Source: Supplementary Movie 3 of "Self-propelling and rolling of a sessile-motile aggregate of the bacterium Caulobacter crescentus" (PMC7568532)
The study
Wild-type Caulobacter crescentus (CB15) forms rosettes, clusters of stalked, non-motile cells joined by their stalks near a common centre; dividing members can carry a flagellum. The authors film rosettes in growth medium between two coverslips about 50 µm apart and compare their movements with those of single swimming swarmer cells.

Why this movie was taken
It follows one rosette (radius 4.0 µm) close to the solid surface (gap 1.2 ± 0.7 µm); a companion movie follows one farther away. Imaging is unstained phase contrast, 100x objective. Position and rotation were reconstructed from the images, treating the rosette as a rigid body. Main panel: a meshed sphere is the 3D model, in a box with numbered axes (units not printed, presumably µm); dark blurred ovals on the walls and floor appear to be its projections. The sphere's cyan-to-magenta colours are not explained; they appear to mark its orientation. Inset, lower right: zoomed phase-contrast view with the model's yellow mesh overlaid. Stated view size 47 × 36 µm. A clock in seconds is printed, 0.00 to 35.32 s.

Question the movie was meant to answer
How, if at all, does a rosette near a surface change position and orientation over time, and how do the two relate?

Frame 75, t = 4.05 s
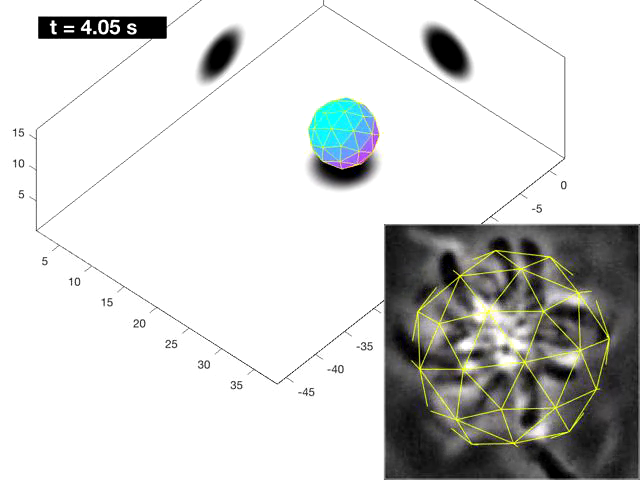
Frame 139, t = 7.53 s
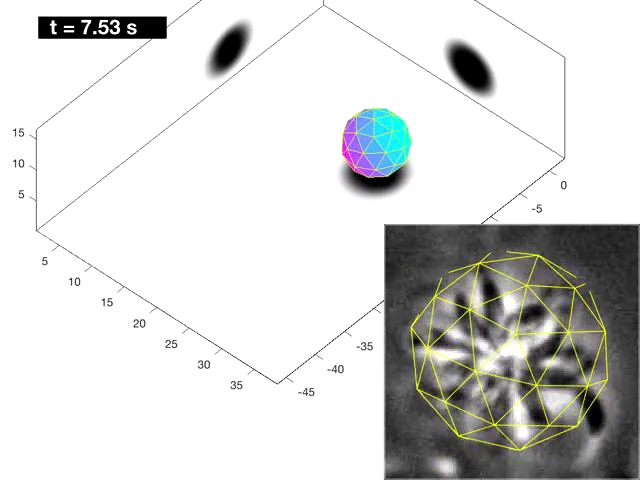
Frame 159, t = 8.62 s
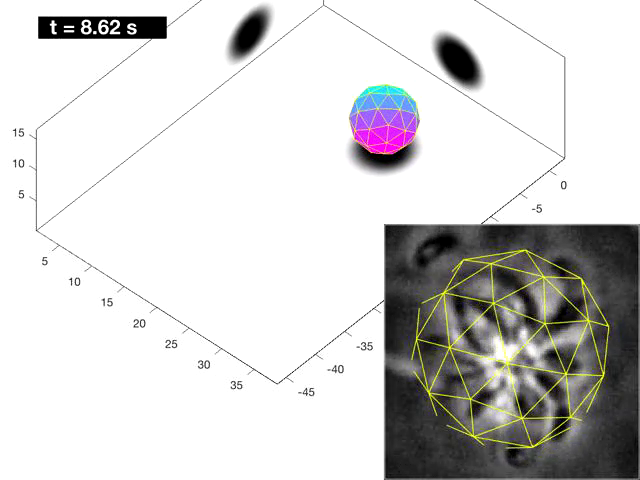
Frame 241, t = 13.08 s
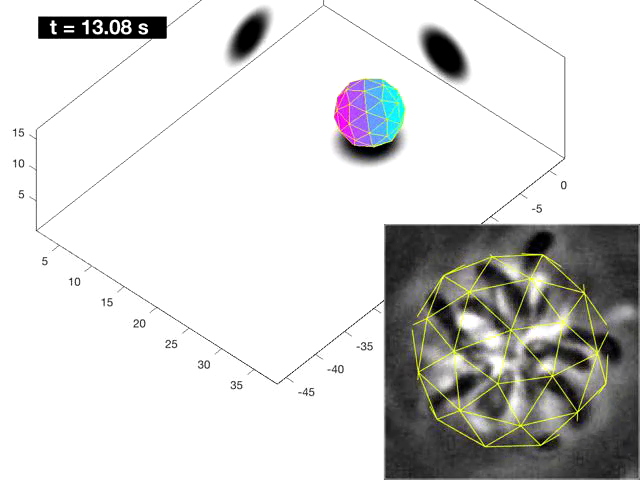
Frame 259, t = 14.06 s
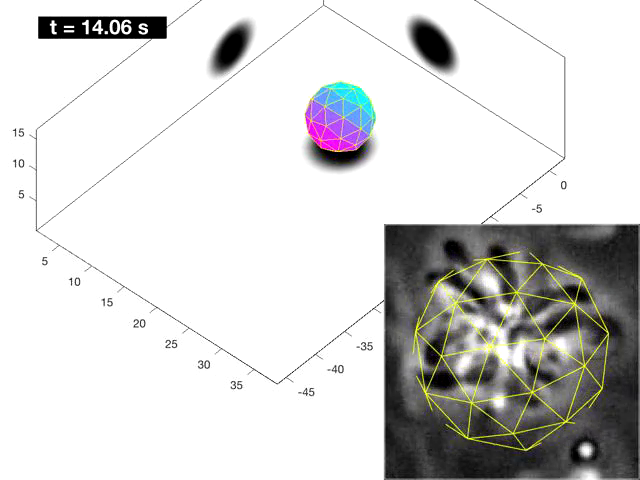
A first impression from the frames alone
Counterclockwise spin vanishes or reverses during several of the colony's highest excursions. Seen: the colony climbs about 1 µm around the flip and pause near 2 s. Its spin fades almost to zero during the 22.7-23.6 s climb and turns clockwise by about 25-35° as it nears its peak at 24.2 s. Near 32 s, again high, it turns clockwise by 15-20°. Counterclockwise spin returns as it sinks in the 25 s and 33 s runs. Inference: the counterclockwise spin may need the nearby wall, which would be a within-movie test of wall-set handedness. Alternatively a motor reversal may both flip the spin and lift the colony, so height would be a consequence. Counterexamples: spin stays counterclockwise during the rises near 18.3 s and 31.4 s, and the 5.9-7.0 s flip has no clear climb. The relation is therefore partial.

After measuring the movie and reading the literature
Colony's spin often reverses while still low
One rolling Caulobacter colony usually spins counterclockwise beside the glass and turned briefly clockwise during its three highest excursions, but five of its eight clockwise spells came while it was still close to the glass, so height alone does not set the spin and the cause remains untested.

The first reader saw a Caulobacter rosette lose or reverse its counterclockwise turn when it rose from the glass, and asked whether the wall makes it turn that way. The tests that would decide this, motor-locked mutants and many rosettes with independent height, cannot be run here. What follows describes one rosette.

Seen. Clockwise turning occurs in all three highest excursions: 13° at 1.7-2.3 s, 25° (34° in raw pixels) at 23.4-24.2 s as the gap rises from 2.06 to 3.33 µm, and 10-23° near 32 s. Gap came from the drawn sphere and shadows. Spin came from the mesh and from mesh-free pixels, which agree at r=0.97. But these are 3 of 8 clockwise spells; the other 5 occur at mean gaps of 0.60-1.11 µm. Above 2.5 µm the colony spends more time turning counterclockwise (1.64 s) than clockwise (1.20 s), and counterclockwise turning resumes at the top. Spin and gap correlate at r=-0.46, beyond every circular shift, but at r=-0.30 (p=0.21) before 22.5 s. The weight rests on two excursions, and the authors' height, inferred from contrast, has a stated uncertainty of up to 3 µm.

Cause, untested. Motor reversal is the leading account, at about even odds. Of 16 starts and ends of clockwise spells, 5 show path and body-frame rotation both turning by more than 120°, including two at a steady gap of 0.7 µm; 3 more reverse the path with rotation turning 84-98°; 8 do not qualify. Of seven events with both turns above 120°, two (29.5, 33.8 s) keep counterclockwise spin. No fixed body axis emerged. The authors report turns near 180° at motor switches and read motor state from circulation.

Which comes first is unclear. Correlation peaks with gap lagging spin by 0.33-0.65 s, yet the climb precedes the flip in 2 of 3 excursions, and spin against climb rate is not significant (p=0.17). I therefore do not claim that reversal lifts the colony.

A wall effect survives as a rival. None of 36 steps below 0.4 µm is clockwise, and rotation is more aligned with the wall normal at small gaps (r=-0.45). One distant rosette shows no preferred spin, and the authors' simulation tips the flagellum upright at the wall. Even the highest points here lie within one radius of the glass, so this movie cannot exclude it.

Spin about the wall normal against gap was not found in the text or in the figures viewed (Figs 2-4, Supplementary Fig. 6). The nearest papers opened are the source itself and PMC4438609.

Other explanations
1. The wall sets or strengthens CCW spin (about 25%). For: no CW below 0.4 µm (0 of 36 steps); share of rotation about the wall normal falls with gap (r=-0.45); climb precedes flip in 2 of 3 excursions; far rosette has mean cosine -0.04 against +0.49 here; in simulation Movie 5 the flagellum swings toward the wall normal at d=0. Against: 5 of 8 CW spells at low gap; CCW at gaps above 3 µm, though that is still within one radius (4 µm), so wall influence is not excluded there. The near-far contrast compares one rosette with one other.
2. Height artefact (about 15%). Height is inferred from image contrast with a stated uncertainty 'less than 3 µm', as large as the excursions; before 22.5 s gap does not follow inset contrast (|rho|<0.2). Against: frames above 2.5 µm are blurrier (LoG 1.12 against 1.34±0.09), but this is the same kind of cue; revisits of the same top face give different gaps (0.83-2.37 µm).
3. Chance in one track with two dominant excursions (about 10%): without them the relation is weak.

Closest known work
Nearest, opened: PMC7568532 (source). Same: motor switching reverses path and circulation; wall proximity changes in-plane rolling. Left as new: spin about the wall normal compared with gap in one rosette, with a partial relation.
PMC4438609 (opened in passages): simulated E. coli circle near walls, with sense set by surface slip and curvature related to gap width. Differs: single pusher cell, trajectory curvature not body spin, no aggregate.
PMC6356978 (abstract only): two-flagella model swimmer near a surface. PMC7522084 (abstract only): forward-backward E. coli, mean turn 150°. Neither concerns an aggregate.
Five searches found no paper relating rosette spin to height; they cover titles and abstracts of open papers only.

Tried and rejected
- Full icosphere fit failed when the lower (magenta) half faced the viewer; replaced by model-free registration, which matches it (r>0.999) on 159 good steps.
- One outlier step (frame 581) was interpolated. It lies at 31.6 s, next to the flip near 32 s; the raw-pixel spin does not use it and still shows that flip (23°).
- One fixed body-frame motor axis was not seen: second-moment fractions 0.21/0.37/0.42. This goes against a simple single-motor picture, though integration drift could hide an axis.
- Top face as sole cause of apparent height: rejected.
- Lift-off caused by reversal: not supported (spin/climb p=0.17; climb first in 2 of 3).
- Movie 4 spin against climb rate: r=+0.28, p=0.02, opposite in sign to the near rosette. Height was crude there, but it counts against any general spin/climb rule.
- Raw-pixel spin is about 1.25 times mesh spin, so angles are uncertain by about a quarter or more.

